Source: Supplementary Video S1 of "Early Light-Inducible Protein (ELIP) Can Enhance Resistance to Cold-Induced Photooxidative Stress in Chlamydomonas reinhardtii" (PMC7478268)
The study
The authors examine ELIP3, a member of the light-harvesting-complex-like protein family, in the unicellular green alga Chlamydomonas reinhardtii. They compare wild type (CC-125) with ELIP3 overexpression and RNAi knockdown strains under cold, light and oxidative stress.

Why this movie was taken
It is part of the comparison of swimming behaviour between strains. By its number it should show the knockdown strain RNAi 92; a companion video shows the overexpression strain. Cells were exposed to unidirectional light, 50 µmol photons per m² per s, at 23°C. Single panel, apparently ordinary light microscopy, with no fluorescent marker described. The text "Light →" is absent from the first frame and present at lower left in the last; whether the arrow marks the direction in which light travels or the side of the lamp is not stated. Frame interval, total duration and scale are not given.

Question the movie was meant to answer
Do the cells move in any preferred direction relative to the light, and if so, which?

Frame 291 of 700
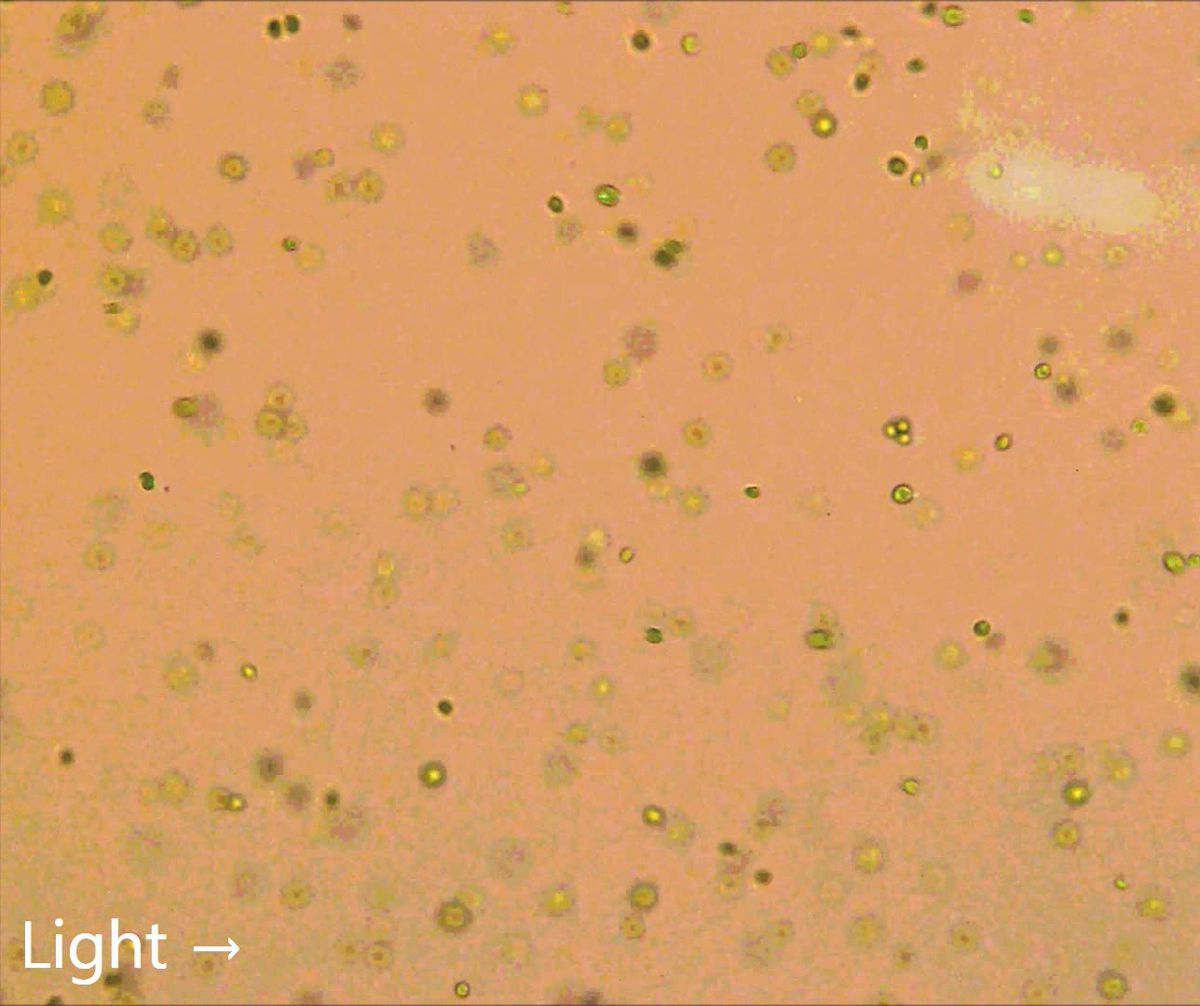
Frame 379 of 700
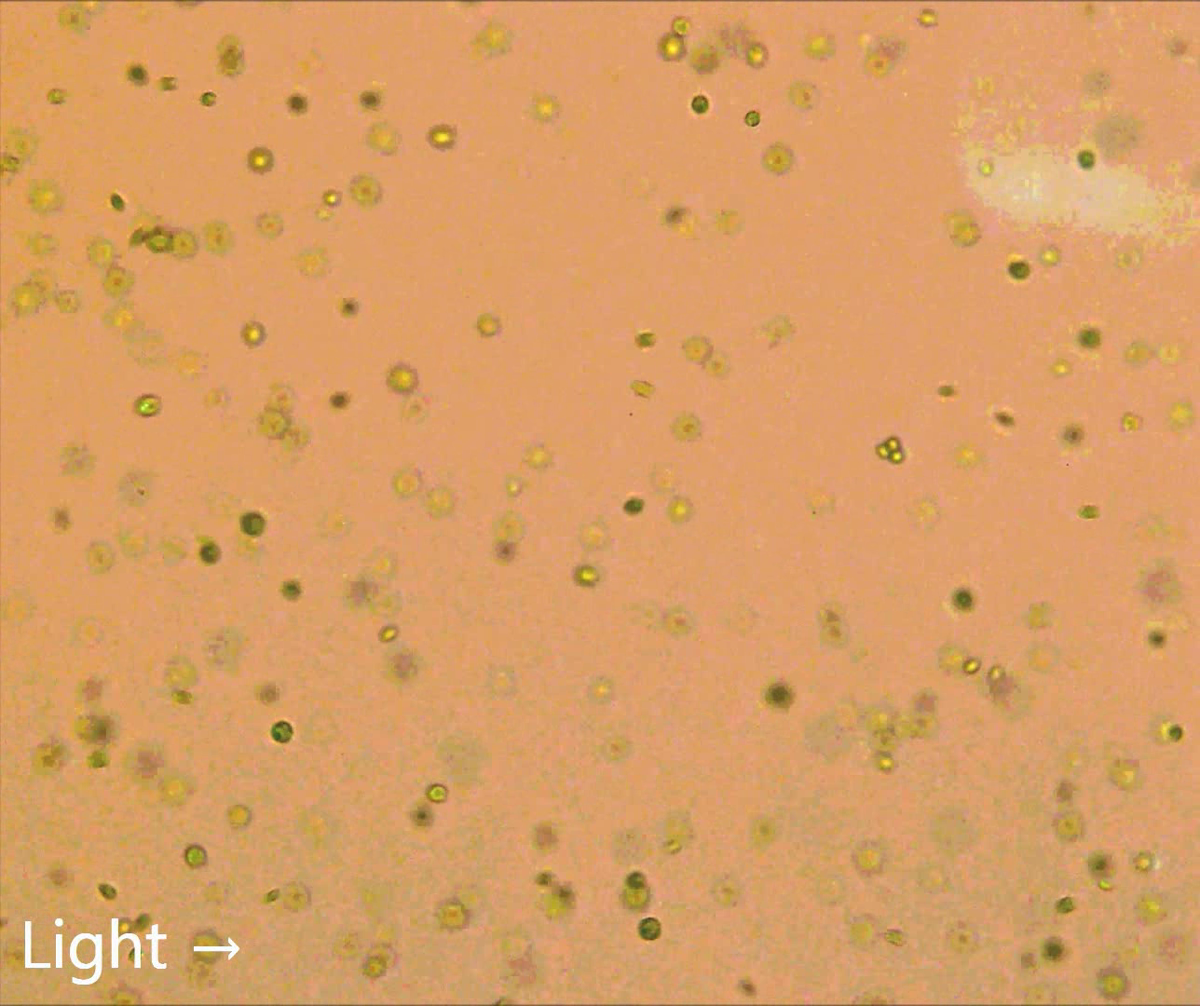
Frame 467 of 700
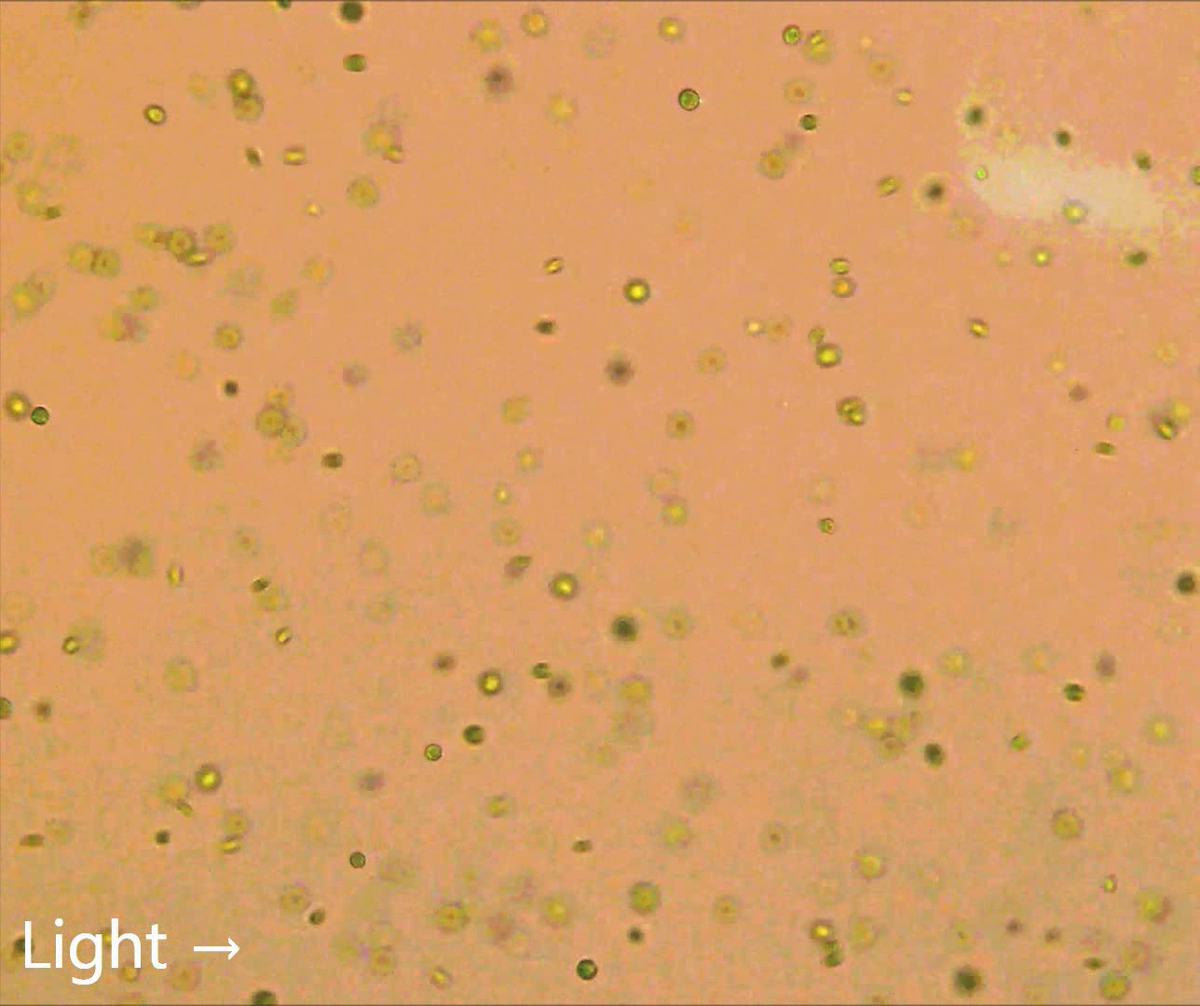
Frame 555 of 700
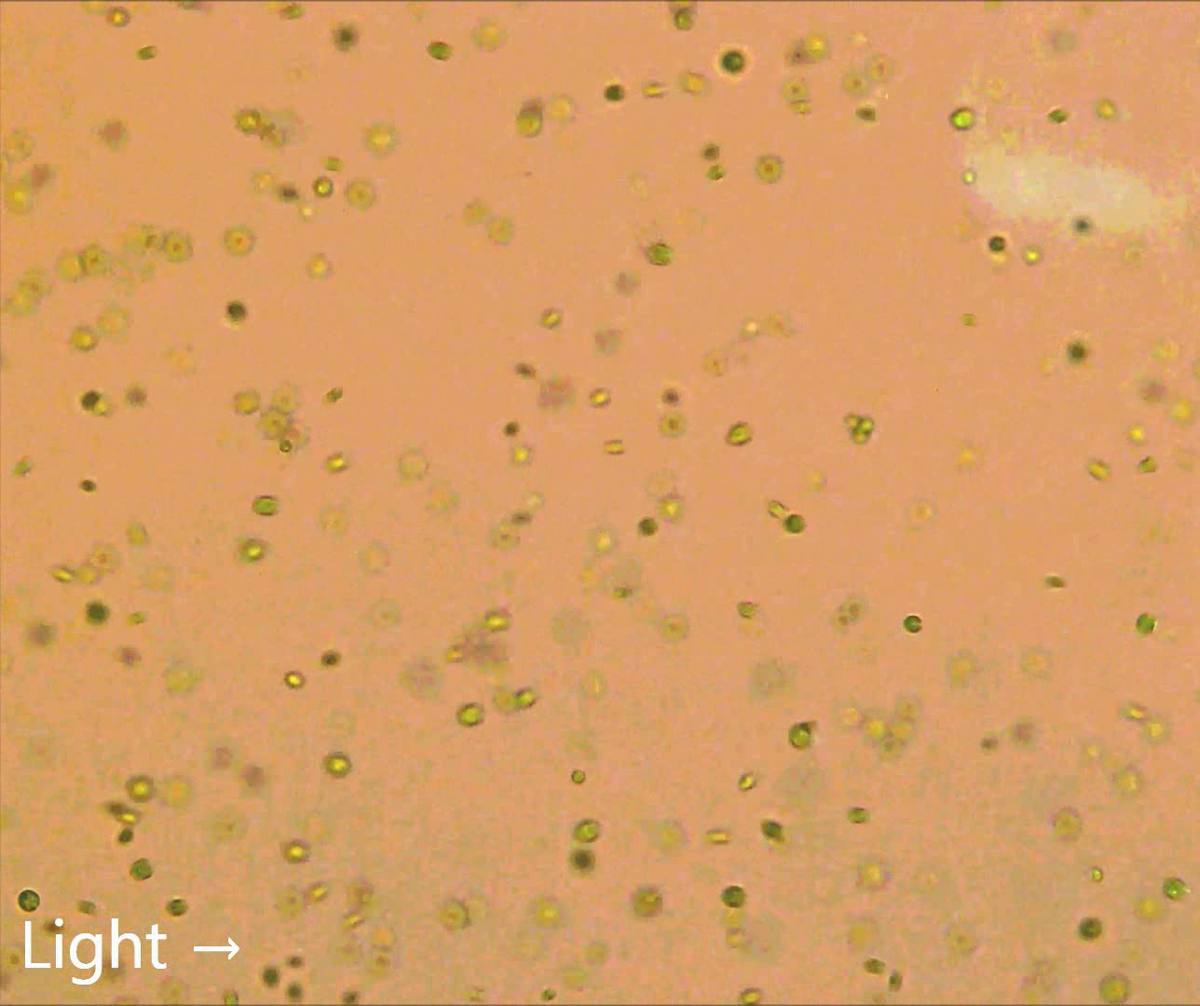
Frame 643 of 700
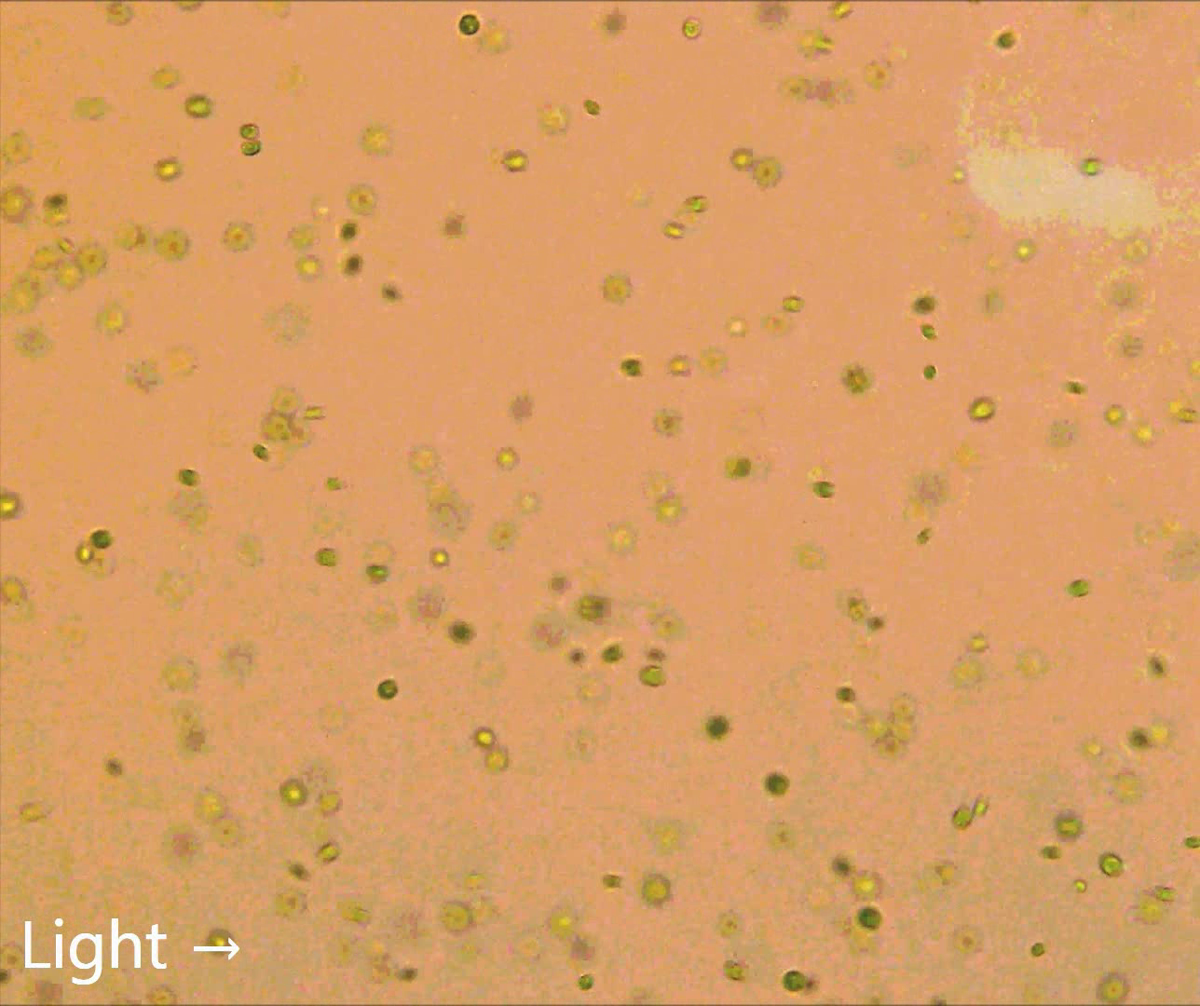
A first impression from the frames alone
Swimmers travel with the arrow here but mainly against it in the companion strain. About four in five, then nearly nine in ten, judged paths run rightward here, and the heading never reverses. The companion counts run the other way. If the lamp position is the same, the strains differ in the sign of steering rather than the ability to steer. A link from ELIP3 level to sign through chloroplast redox is inference. Lamp side, culture age and prior light history could also flip the sign.

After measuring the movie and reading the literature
Opposite light-steering in two algal cultures
After a side light comes on, most algae in the movie assigned to the low-ELIP3 strain swim rightward along the drawn light arrow, while most in the companion ELIP3-overproducer movie swim leftward; the source paper already reports this, but one movie per strain cannot show that ELIP3 is the cause.

Three tests that the interpretation needs are missing or inconclusive: a shared lamp side, wild-type and further knockdown movies, and ELIP3 level in the filmed cultures. What follows is one movie per strain.

The observation itself is real. In the main movie the side light comes on at frame 169. Before it, 113 of 221 swimming tracks go right; from 250 frames after it, 301 of 327 do. Counting each concurrent swimmer once gives 27 of 50 at frame 91 and 40 of 43 at frame 681. In the companion the late count is 225 of 264 leftward. Both halves of each field agree, and so does a correlation that needs no tracking. Settled cells stay put, so flow is unlikely.

'Never reverses' needs a small caution. From 23 to 43 frames after light, only 16 of 48 windowed tracks in main go right. The tracking-free measure stays within its pre-light range, so an early leftward phase is possible but unconfirmed. The companion was also not neutral before light (93 of 150 rightward).

The authors state the conclusion themselves: RNAi 92 negative, overexpressor positive like wild type. The finding is theirs; I add counts.

Was the lamp on the same side? In the companion, swimmers' green flank asymmetry changes when the lamp comes on. In main it does not, and settled cells stay within sham variation in both movies. The pixels do not settle it; the arrow and text are the only evidence. I put a true sign difference between these two cultures at 80%.

ELIP3 as the cause is much weaker. No ELIP3 protein or transcript is visible in wild type at 23C and 50 umol light, and the 23C lane is blank again in Figure 7. Knockdown is documented only in the cold. Electron transport at 23C is alike in all strains, although RNAi 92 begins with slightly lower quantum yield. The redox argument seems reversed: oxidants favour positive and scavengers negative phototaxis, whereas the authors suggest the knockdown fails to stay reduced. A clone or culture-state effect fits better: the cultures already differ twofold in speed before light, and phototactic sign depends on light history. That is inference.

One detail absent from the passages read is the slower rise of bias in main. With frame interval and lamp strength unknown, it is a lead only.

The useful test: wild type, overexpressor and several knockdown lines on the same day, lamp marked, at 23C and after cold induction of ELIP3.

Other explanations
1. Clone or culture state unrelated to ELIP3 (insertion site, selection, age, clock, light history): about 70% as cause, given a real sign difference; inferred, not tested. For: one clone, one movie; ELIP3 not visible at 23C in wild type; main already differs before light (4.35 against 8.77 px/frame) and has more settled or defocused cells. Against: wild type is stated, without data, to be positive.

2. Lamp on opposite sides with the arrow label reused: about 13%. For: setup undocumented; lamp-side cue absent in main. Against: authors' arrow and text. The slower onset in main does not exclude it.

3. Movies swapped or misassigned between strains: about 5%. Identity rests on file number and text.

4. Flow, drift or tracking bias: below 2%. Against: settled cells fixed, both field halves agree, tracking-free check agrees.

5. Sign that changes with adaptation. Sign can switch after about 11 s of exposure and adapt over tens of seconds (PMC5471259). The possible early leftward phase in main (16/48) would fit, but the tracking-free check does not confirm it. Later switching outside the file is not testable.

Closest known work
Nearest: PMC7478268 (opened), the source, same claim in words without counts. Left as new: only the counts and the slower onset in main.

PMC8309459 (opened, passages): mutants always positive; ROS gives positive and scavengers negative sign; CC-124 (agg1) is negative. Same: sign varies with strain. Differs: opposite mutant sign, not ELIP3.

PMC5471259 (opened, passages): sign and strength depend on light history over seconds to tens of seconds. Differs: one strain, localised light.

PMC7619489 (opened, passages): cell-body lensing and sign reversal in eyeless mutants; bears on the lamp-side cue.

PMC12664618 (opened, passages): rhythms in phototaxis rate, not sign.

Wakabayashi 2011 and Ide 2016 are known here only as citations; two searches did not return them.

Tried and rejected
Lamp side from flank brightening: change in companion swimmers only. Results against it: no change in main's sharp movers; mixed change by heading in main (right +1.8, up -0.1, left +0.7, down +1.3); long-window settled-cell change in main is mostly slow drift; short-window settled-cell steps within sham range in both movies; the blue asymmetry of swimmers goes opposite ways in the two movies (right-goers in main -4.7, left-goers in companion +3.4), so it follows heading rather than lamp.

Lamp side from background gradient: inconclusive; blue rise is similar at both edges of main and slightly higher at the left edge of the companion, next to bright dust.

Brief early leftward phase in main: suggested by tracks (16/48; 16/49 at frame 201), not by the tracking-free measure.

Pre-light baseline of the companion is not neutral: 93 of 150 rightward, opposite to its later heading and unexplained.

Late speed rise in main (4.35 to 6.37 px/frame) was not pursued; straighter or more in-plane swimming would also produce it. Late left-goers in main are slower than right-goers (2.7 against 6.7); few steps, possibly poor links.

